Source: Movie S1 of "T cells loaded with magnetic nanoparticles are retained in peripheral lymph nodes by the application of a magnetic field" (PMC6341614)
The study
The authors load T cells with iron oxide magnetic nanoparticles (MNPs) and test, in vitro and in mice, how the cells behave when an external magnetic field is applied.

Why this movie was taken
It is the MNP-free condition of the flow chamber assay; these cells received no nanoparticles. T cells, stained with calcein-AM (green), are infused through a channel slide 0.4 mm high at 0.5 dyne/cm2 (about 100 µl/min). The paper uses human Jurkat cells and mouse primary T cells in this assay; which is shown here is not stated. The caption says the movie covers times before and after a magnet is applied at the upper part of the chamber. The methods give one image per second for 4 min, with the magnet placed after the first 60 s; the printed clock runs from 00:01 to 01:10 (probably min:s), so this file may be shortened, and the moment of magnet placement is uncertain. Coloured lines in some frames are probably software cell tracks. No scale is given.

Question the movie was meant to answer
How do T cells without nanoparticles move in the flow chamber before and after the magnet is applied?

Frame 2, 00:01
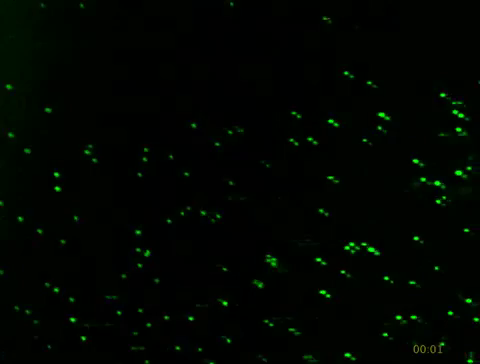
The system is a suspension of living T cells carried by slow laminar flow through a shallow channel. Intracellular esterases convert calcein-AM into a fluorescent dye that intact membranes retain, so each bright spot reports a viable cell. In such a channel, fluid moves fastest at mid-height and slowest near the walls; T cells are slightly denser than medium, so they tend to sink into the slow layer, where they may roll, drift or briefly stick. Integrins can hold T cells against shear, but whether this surface offers any ligand is not stated. Without iron oxide particles, the cells should feel almost no magnetic pull, so this control asks whether the magnet alone changes their transport or capture.

At 00:01, presumably before the magnet, the cells are scattered through the channel, with no band gathered along the upper part. Most appear compact, consistent with slow or stationary cells, while a few faint horizontal streaks probably come from cells carried quickly during the exposure, placing the flow axis along the channel. One frame cannot give their speed or direction. Many spots have a dimmer partner at nearly the same offset, probably a doubled image, so they should not be read as T-cell pairs or divisions.

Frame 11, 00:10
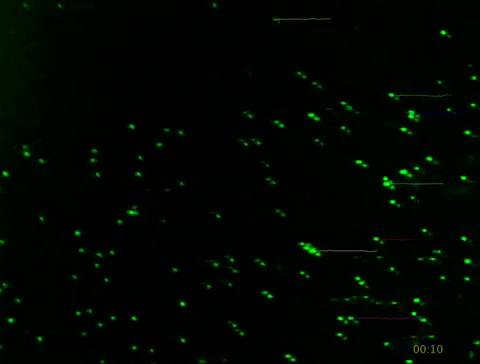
The flow is carrying nearly all of the T cells one way along the channel, and most compact cells prove to be slow travellers. They move roughly one cell diameter per second on nearly straight paths, while streaked cells pass much faster, probably higher in the flow. Free cells near a wall at 0.5 dyne/cm2 would be expected to move much faster than this, so the slow cells may be rubbing or briefly bonding along a surface; without a scale or visible rotation, rolling cannot be claimed.

Surface contact can also stop a cell. In a bright cluster of the busiest mid-channel lane, the leading cell brakes over two to three seconds and stands still from about 00:09, so the trailing cell closes on it; the group tightens because its leader stopped, not because the cells attract each other. Two dim mid-channel cells stay fixed the whole time.

The few cells at the upper edge of the view advance only about a third as far, perhaps slowed by a side wall. No cells gather toward the upper part, and nearly all paths are parallel to within about 1.5 degrees, giving a baseline presumably still before the magnet.

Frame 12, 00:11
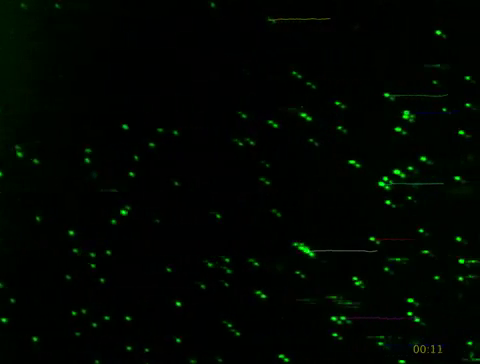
The same transport continues, and standing still is now plainly a third behaviour beside slow travel and fast transit. Two dim cells mid-channel keep the positions they have had since 00:01, while neighbours move about a cell diameter downstream each second. Ten seconds is too long for a chance slowing, so bonds or surface friction probably hold them. The bright cell that braked in the tight cluster also stays put, for about two seconds so far, which cannot yet separate a pause from firm arrest.

Its trailing neighbour slides past it, so these two cells are not rigidly joined, fitting a chance encounter. Drawn-out streaks from several fast cells share the lanes of the slow ones, suggesting cells carried at different heights in the same flow.

The cells at the upper edge again advance less than half as far as most, consistent with a side-wall slowdown. Paths stay parallel, with no drift toward the upper part, so the presumed pre-magnet baseline holds.

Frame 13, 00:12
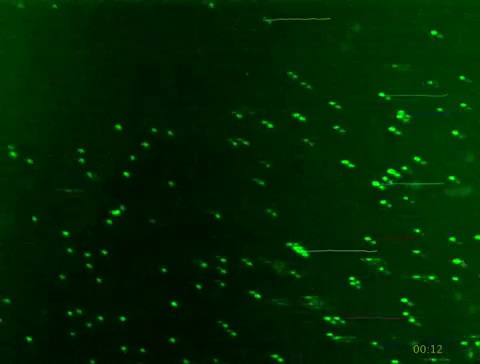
The T cells keep their flow-driven transport unchanged while the whole field brightens within a second. Calcein leaking from damaged cells could not spread so evenly and so fast, and the cells stay bright, so this is probably stray light. It probably marks the magnet being put in place: in the companion movie of particle-loaded cells a similar brightening lasts from 00:07 to 00:10, and the cells begin turning toward the upper part as it happens. If so, the minute before placement given in the methods was largely trimmed from this file.

These particle-free cells show no abrupt response. Most still move about one cell diameter downstream, streaked cells cover several times that distance, and cells at the upper edge still lag. None visibly veers, though one second is too short to reveal a slow drift.

The two dim mid-channel cells still hold position, as they have since 00:01. The bright stationary cell in the tight cluster holds for about a third second, while its bright neighbour moves farther away. This favours weak adhesion or surface friction over chance slowing, though the bright cell's arrest need not be firm.

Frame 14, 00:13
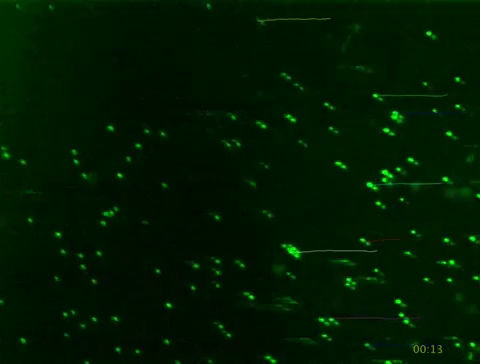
The T cells remain in flow-driven transport, with no obvious change one second after the brightening. Most again move about one cell diameter downstream, cells at the upper edge advance less than half as far, and streaked cells cover several times more. Every cell, including the non-moving ones, also shifts slightly away from the upper part by a similar amount, so this is a movement of the view, not sideways migration or a force on the cells.

The background darkens again while the cells stay bright, so the brightening was brief. Stray light together with a nudge of the view is what placing a magnet against the chamber would produce, which strengthens the case that the magnet has just arrived.

The two dim mid-channel cells and the stationary bright cell in the cluster keep their places. A second bright cell from upstream draws alongside that stationary neighbour, while the first one to pass it moves farther away. Such independent motion favours local adhesion or friction acting on individual cells over cell-cell aggregation.

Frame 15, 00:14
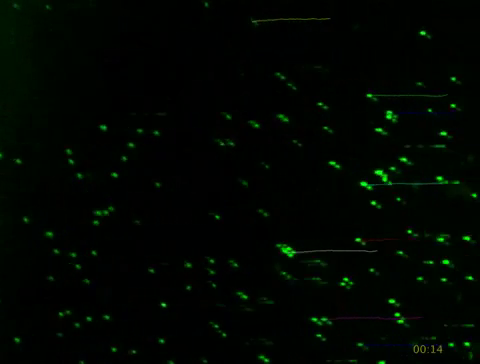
The T cells continue in steady, flow-driven transport, with no sideways turn that two seconds after the brightening could reveal. Most advance about one cell diameter downstream on nearly parallel paths, although individual steps range from about half that to somewhat more. This spread fits cells at slightly different heights, or with different surface friction, in the same stream. Cells at the upper edge again cover less than half the usual distance, while one just inside it keeps pace, so the slow zone is narrow, as a side wall would produce.

The two dim mid-channel cells have now held since 00:01, and the stationary bright cell in the tight cluster for about five seconds, strengthening the case for local adhesion or friction. The bright cell that drew alongside it has now passed and moved on, so the contact did not capture it.

New dashed streaks are probably single fast cells recorded several times within one frame, not chains of cells. The remaining haze fades while the cells stay bright, again pointing to stray light rather than dye loss.

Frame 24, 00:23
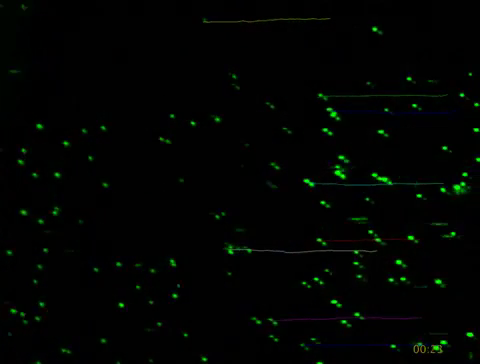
A minority of the T cells now bend toward the upper part, although none carries particles. Over nine seconds about one path in four leans that way, mostly by 1.5 to 6 degrees, and more often in the half of the channel nearer the upper part; cells followed from before 00:12 make the turn at about the brightening. Neighbours at the same level keep straight, so a change in the flow alone explains this poorly. It is far weaker than in the companion movie, where over nine in ten particle-loaded cells turn, typically by 10 to 15 degrees. Residual particles or a nudged slide are possible causes.

Downstream speed is unchanged, at about nine to ten diameters in nine seconds. Farther from the upper part, a streaked cell slows smoothly from about four diameters per second to little more than one, as a cell sinking into slower fluid near a surface would.

Arrest begins and ends cell by cell. One dim held cell lets go at about 00:18, while the other stays. The bright stationary cell holds, about 14 seconds in all, as another bright cell slides past; the one that passed it earlier itself stops downstream at about 00:20.

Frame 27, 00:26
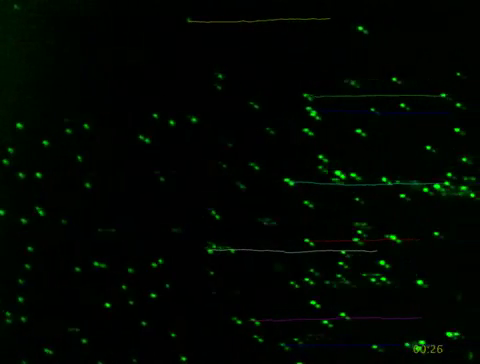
Flow still drives the T cells downstream, and adhesion appears local to individual cells. Two bright cells in the busiest mid-channel lane hold position for the full three seconds, the upstream one for about 17 seconds in all and the other for about six. Meanwhile a dim cell beside one of them slides off, and a bright cell between them leaves one and closes on the other. Holding still while neighbours pass at the same level favours contacts particular to each cell, perhaps a few bonds or a rougher patch of surface, over a pocket of slow fluid.

Most other cells advance two to four cell diameters. Slightly farther from the upper part, one cell steadily covers about twice its neighbour's distance and overtakes it, so their pairing was again passive. One dim, blurred cell travels about half again as fast as most, probably slightly above the surface in quicker fluid.

Newcomers follow the clump near the inflow end, stretching the group into a loose string. Over the last nine seconds about a quarter of the paths still lean slightly toward the upper part while the rest stay flat, so the weak deviation persists and no cells gather there.

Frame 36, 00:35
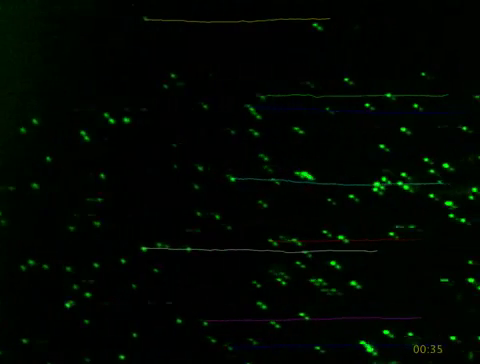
Adhesion here is reversible and particular to single cells. Of the two held cells in the busiest mid-channel lane, the downstream one stays put, about nine seconds in all, until a neighbour reaches it at about 00:29; by 00:30 the pair is moving off, soon at the speed of the other cells. The bump, or drag around a doublet, may have broken a few weak bonds, though chance detachment would look the same. The other held cell keeps its place, now for about 26 seconds, while cells slide past without being captured. Just downstream of the dim held cell, another dim cell stops from 00:28 to 00:33 and then moves on.

Most cells advance about seven to eleven diameters, those near the upper edge about eight; the earlier laggards ran closer to the edge, so a narrow side-wall slow zone still fits. Fast cells keep joining the slow layer: farther from the upper part, one slows smoothly from over four diameters per second to about one and a half, probably by sinking.

About one path in six leans slightly toward the upper part, again mostly in the half of the channel nearer it; the rest stay flat.

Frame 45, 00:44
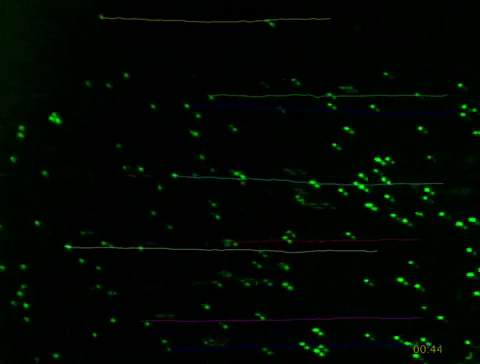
One T cell keeps a lasting grip while the flow carries the rest past it. The bright held cell in the busiest mid-channel lane keeps its place for another nine seconds, about 35 seconds in all since it braked there at 00:09. Neighbours slip by on both sides, so bumping alone does not dislodge it, unlike its former companion. Integrin bonds are possible, but so is nonspecific sticking. Its hold began before the brightening that probably marks the magnet, so magnetism is not needed to explain it.

Elsewhere, unequal speeds reshuffle the groups. Farther from the upper part, a bright cell catches a slower one and edges ahead, while near the outflow end a trailing cell closes on its leaders to form a tight clump. Whether that clump is bonded or merely crowded is unclear.

Most cells advance seven to twelve diameters, one about fourteen. About a fifth of the paths lean toward the upper part by a few degrees, a third of those in the half nearer it, while the others stay flat. About half a minute after the probable placement, the deviation has neither spread to most cells nor gathered them there.

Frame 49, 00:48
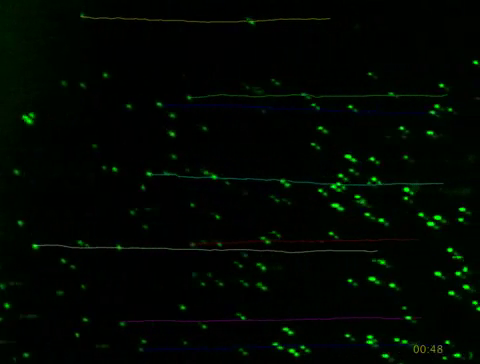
The long-held T cell in the busiest mid-channel lane now lets go, so its grip was persistent but reversible. It stays put for the first second, then creeps downstream and reaches roughly its neighbours' speed by 00:48, ending a hold of about 36 seconds. A dim, apparently separate cell slides close beside it as it starts to move. As with its former companion, contact or disturbed flow may have broken the last few bonds, though spontaneous detachment fits too. This tempers my earlier statement that bumping alone does not dislodge it. The gradual start suggests bonds or friction giving way in stages.

A dim cell farther from the upper part stays fixed throughout, as it has since 00:01, so arrest has not ended everywhere. Just upstream, a trailing cell overtakes its slower partner, while the tight clump near the outflow travels intact, which suggests weak cohesion or simply matched speeds.

Most cells advance about three and a half to five diameters. Over the last nine seconds about a quarter of the paths lean slightly toward the upper part, more often in the half nearer it; most stay flat, so there is still no pull shared by all cells.

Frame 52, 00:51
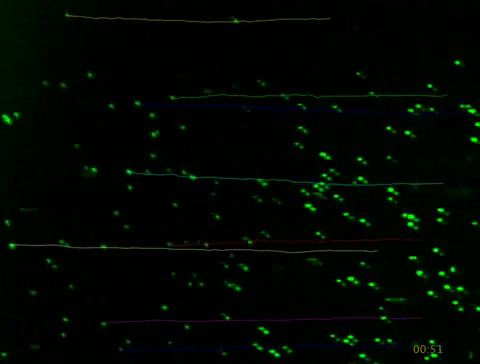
The T cells are sorted mainly by their distance from the surface. Two dim, blurred cells make this plain. Each starts almost on top of a compact, sharper cell, and in three seconds one travels about twice and the other about three times as far as its neighbour. They pass without slowing or taking the neighbour along, so they probably overlapped only in projection, riding higher in faster fluid.

The cell just released in the busiest mid-channel lane now moves almost as fast as most, so it rejoined the slow layer with little lasting drag. Contacts between slow cells look equally loose. Near the inflow end a trailing bright cell closes on two leaders, while in the tight outflow clump one cell falls behind and a gap opens. This weakens my earlier suggestion of cohesion there in favour of nearly matched speeds.

The dim held cell keeps its place, so local adhesion persists. Most others advance two and a half to four diameters, those near the upper edge slightly less. Over the last nine seconds about a fifth of the paths lean slightly toward the upper part, a weak bias beside the spread in speed.

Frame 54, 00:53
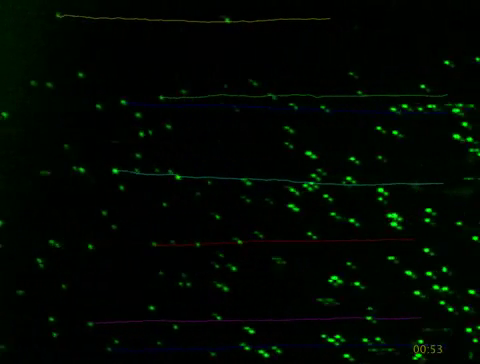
The T cells keep drifting in the same layered flow, and the new clusters form because cells catch up with each other, not because they attract each other. Toward the inflow end and far from the upper part, a bright cell advances steadily faster than the slow one ahead of it, so their gap shrinks to near contact in two seconds. The leader does not speed up to meet it, and whether they will bind is not yet visible. A tight clump nearer mid-channel stays together, through cohesion or simply matched speeds.

One blurred cell leaves a slow pair behind at about three times its speed, and a streaked cell travels about five times as far as most; both probably ride higher in faster fluid.

The dim held cell stays fixed, as it has since 00:01, while most cells move about two diameters. Over the last nine seconds about a fifth of the paths lean slightly toward the upper part and the rest stay flat. Some 40 seconds after the probable magnet placement, downstream transport is unchanged and no cells collect at the upper edge.

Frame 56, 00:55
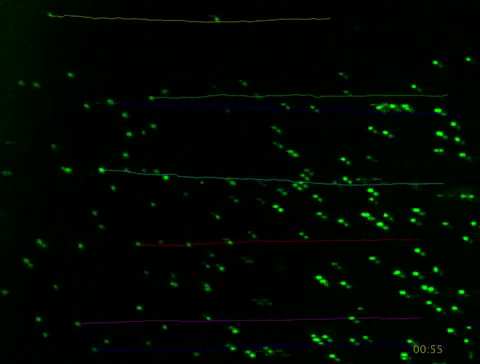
The flow is now pulling apart one T-cell clump while assembling others, so these groups look like temporary overlaps of cells travelling at different speeds. In the tight clump on the inflow side of mid-channel, one cell emerges downstream at about twice its companions' speed, opening a clear gap. That argues against cohesion there. Closer to the upper part, a faster cell closes up a string of slow ones while a streaked cell overtakes the string several times faster, probably higher in the flow. Nearer the outflow, a bright cell catches its dim leader.

The bright cell released in the busiest mid-channel lane at about 00:46 brakes again after travelling only about seven cell diameters, barely moving in the last second while its neighbours still advance about a diameter. The same cell stopping twice at different places points to something sticky about that cell, perhaps more adhesive molecules or a damaged surface, rather than to one sticky spot.

The dim held cell has stayed fixed since 00:01. Over the last nine seconds about a fifth of the paths lean slightly toward the upper part, most stay nearly parallel, and the mid-channel braking shows no sideways component.

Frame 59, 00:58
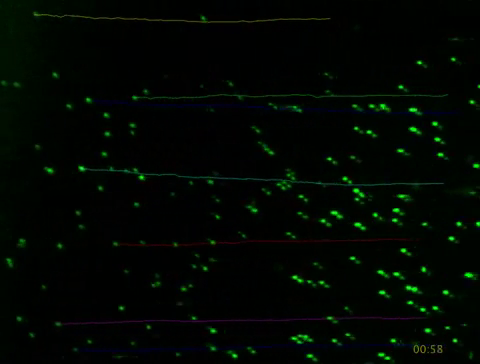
The bright T cell in the busiest mid-channel lane has gone from travel back to arrest, its second hold. Having braked at the end of the last interval, it does not move for three more seconds, while slower-layer neighbours pass nearby and a dim, streaked cell shoots through its lane unhindered. The stop was abrupt and again affects this one cell while others pass freely, which points to new bonds or sticking that depend on the cell itself; the movie cannot tell integrin adhesion from nonspecific contact. The dim held cell also stays put, as it has since 00:01.

Around them, unequal speeds keep breaking up groups. Farther from the upper part, a tight pair splits as one cell slows in the final second while its partner moves on, and a third cell closes from behind. The small knot just downstream of the re-arrested cell travels intact, perhaps only because speeds match.

Most cells advance about two and a half to four diameters. Over the last nine seconds about a fifth of the paths lean slightly toward the upper part, chiefly in the half nearer it, with no increase in downstream speed or gathering at the upper edge.

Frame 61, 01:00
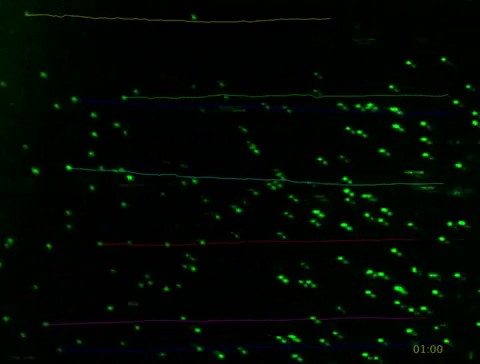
Flow and surface contact still dominate T-cell motion at 01:00. This is not the end of the baseline despite the stated minute, because the stray light and the first sideways turns at about 00:12 place the magnet some 48 seconds earlier. Most cells advance two to three diameters; those near the upper edge are a little slower, and none gathers there. Over the last nine seconds about one path in six leans slightly toward the upper part.

The re-arrested bright cell in the busiest mid-channel lane holds for two more seconds, about five in all, while a slow knot from upstream draws almost level without being caught or dislodging it. A dim, streaked cell leaves that knot at about four times its speed, so it had probably only overlapped it from higher in the flow. The dim held cell also stays fixed, as it has since 00:01.

Farther from the upper part, near the inflow end, a bright clump separates: its leader travels nearly three times as far as its partner. Elsewhere, a bright cell catches a slower one, again showing encounters driven by unequal speeds rather than lasting cohesion.

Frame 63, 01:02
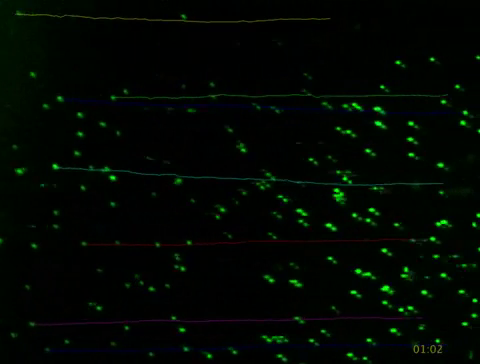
The T cells pass 01:02 with no new change in transport, so nothing in their motion marks 01:00 as the moment the magnet came; the stray light and the weak turning of some cells at about 00:12 remain the better marker. Most still advance two to three diameters downstream, and cells near the upper edge a little less. Over the last nine seconds a little over a fifth of the paths lean toward the upper part, still a weak bias limited to some cells.

The re-arrested bright cell in the busiest mid-channel lane holds its place, now for about seven seconds in all. The slow knot beside it moves on downstream, while a faster cell approaches at about three times the knot's speed, then appears to slow as it merges with it. Crowding or contact could brake it, but overlapping cells make this uncertain. A streaked cell, five to six times faster than most, sweeps close by without dislodging the arrested cell.

Farther from the upper part, another fast cell catches and draws just past a slow one, again fitting passive encounters.

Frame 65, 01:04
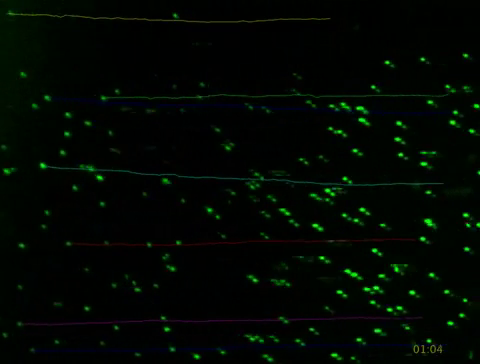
The fast T cell that merged with the slow mid-channel knot has come out ahead of it, so the knot did not capture it. It travels about two and a half times as fast as the slowest knot member in both seconds, and a clear gap opens. My earlier suggestion that contact or crowding slowed it now looks unlikely; the cells had probably overlapped in view at different heights or with different surface drag.

The re-arrested bright cell just beside the knot's path keeps its place, for about nine seconds in all. It carries no added magnetic particles and first stopped before the probable magnet placement, so adhesion or friction is the likely cause.

Farther from the upper part, two more tight groups come apart as one cell outpaces its partner, while near the inflow end a trailing cell closes on a slower leader. Most cells advance two to three diameters, with upper-edge cells a little behind. Over the last nine seconds about one path in six leans slightly toward the upper part, mostly in the half nearer it; this bias remains far too weak to gather cells there.

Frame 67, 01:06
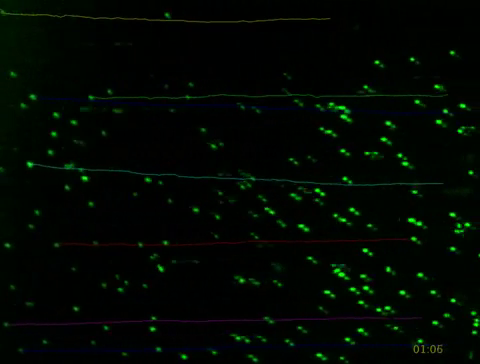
A bright T cell between the busiest mid-channel lane and the upper part now stands out as held by its own contact with the surface. It travelled at more than a diameter per second until about 01:01, slowed, and now does not move in either second, while a slow neighbour closes to near contact and a streaked cell, about three times that neighbour's speed, sweeps past without dislodging it. Two seconds do not distinguish a pause from firm arrest. The re-arrested bright cell in the busiest lane holds too, now for about 11 seconds. Holds have begun both before and after the probable magnet placement, so surface adhesion or friction remains the simplest explanation.

Elsewhere, tight groups keep loosening: farther from the upper part, one cell moves about twice as far as its partner, and near the outflow another pair separates similarly, again arguing against firm cohesion.

Most travelling cells advance two to three diameters, upper-edge cells somewhat over half as far. Over the last nine seconds nearly one path in five leans toward the upper part, while a few lean away, so the sideways bias is real but confined to some cells.

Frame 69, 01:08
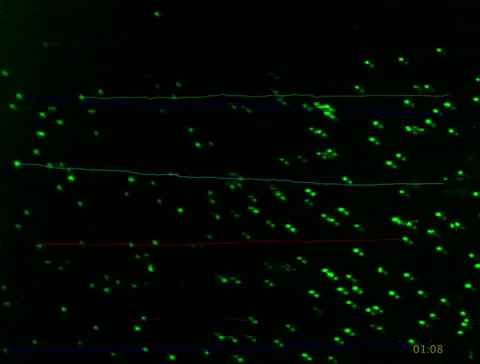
A bright T cell between the busiest mid-channel lane and the upper part stays almost held for two more seconds, about four in all, while the slow neighbour that had closed on it slides past and moves on downstream. Neither captures the other, so the hold belongs to that cell's own surface contact; its slight slip in the last second might be a bond yielding. The re-arrested cell in the busiest lane remains fixed, now for about 13 seconds.

Faster cells keep reshuffling the groups. One leaves a clump near the inflow end at about twice its companions' speed, and another overtakes a slow cell at more than three times its speed, probably from higher in the flow.

Cells near the upper edge now nearly keep pace at about two diameters. One of them drifts less than a diameter toward the upper part, continuing a lean of about five degrees that it has kept for over half a minute. Over the last nine seconds nearly one path in five leans the same way and about one in ten the other way, while most stay flat and downstream speed is unchanged.

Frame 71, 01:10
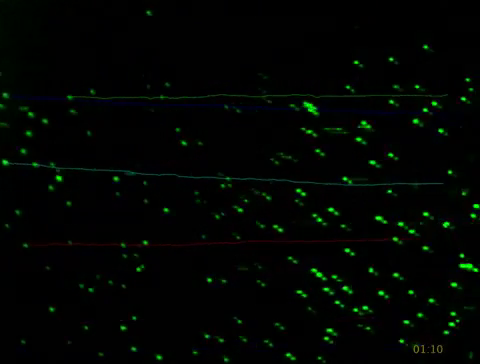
The movie ends with flow and surface contact explaining most T-cell motion. Most cells advance about two to three diameters. Those near the upper edge cover about two, and one drifts roughly half a diameter further toward the upper part.

The bright held cell between the busiest mid-channel lane and the upper part is now creeping downstream, at a little over half its neighbours' speed at first and most of it in the last second. This supports the earlier hint of yielding contact, perhaps bonds breaking in stages. The re-arrested cell in the busiest lane stays fixed, now for about 15 seconds, even as a streaked cell comes close beside it. The dim held cell has kept its place since 00:01.

Just upstream, dim, blurred cells leave a slow bright cell at about three times its speed, probably riding higher in the flow.

Over the last nine seconds about a fifth of the paths lean slightly toward the upper part, over a third of those in the half nearer it, and about one in ten leans away. Almost a minute after the probable magnet placement, no band of cells has formed at the upper edge, so the response of these particle-free cells stays weak and partial.

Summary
Viable T cells, which retain calcein, are carried through a shallow channel by laminar flow. Most creep along at about one cell diameter per second, probably near a surface. Streaked or blurred cells move several times faster, and several slow smoothly, in one case from about four diameters per second to little more than one in ten seconds, probably by sinking into the slow layer. The number of cells in view rises by about 40%. Unequal speeds assemble and pull apart groups, with little sign of lasting cohesion.

Single cells also stop and restart. One bright cell in the busiest mid-channel lane stopped at 00:09, held for about 36 seconds, crept off by 00:48, travelled about seven diameters and stopped again at about 00:54, to the end. A second bright cell held there from 00:20 to 00:29. Weak adhesion or friction explains this, but integrin bonds cannot be told from nonspecific sticking. Stray light and a nudge of the view at 00:12 to 00:13 probably mark the magnet's arrival, and a minority of cells bend slightly toward the upper part from then on.

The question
Largely answered, if the magnet came at about 00:12. In the companion movie of particle-loaded cells a similar flash accompanies their turn toward the upper part; the stated 60 seconds suggests that this file was trimmed. Before 00:12, particle-free cells move downstream in parallel lanes, and none of 96 measured paths leans more than 1.5 degrees toward the upper part. Afterwards downstream speed is unchanged and the median path stays almost straight, but roughly one path in five leans toward the upper part, mostly by 1.5 to 6 degrees, about a third of those in the half of the channel nearer it.

With particles, over nine in ten paths lean, typically by 10 to 15 degrees, and cells line up along the upper edge. Here none collect there. The magnet itself is never seen, so its timing is inferred.

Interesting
1. Some particle-free cells turn when the magnet probably arrives, while neighbours at the same level do not. The turn is clear; its cause is not. Cells carrying stray particles, a tilted slide or disturbed flow are candidates, and the leaning cells also travel slightly faster. A non-magnetic dummy placed the same way, inert beads in the same run and iron staining of the cells would separate these.

2. The same bright cell arrested twice, at sites about seven diameters apart, while others passed freely. This suggests that stickiness belongs to the cell, though two stops could be chance. Integrin-blocking antibodies and a viability or activation stain would test it.

3. A dim cell-like spot occupies one mid-channel place in every frame. It could be a firmly held cell or fluorescent debris; continuous presence makes successive captures unlikely. Raised shear, or EDTA to remove integrin-supporting cations, would help. Most other cells also seem slower than expected for free cells near a wall at 0.5 dyne/cm2, but without a scale I am only moderately sure.

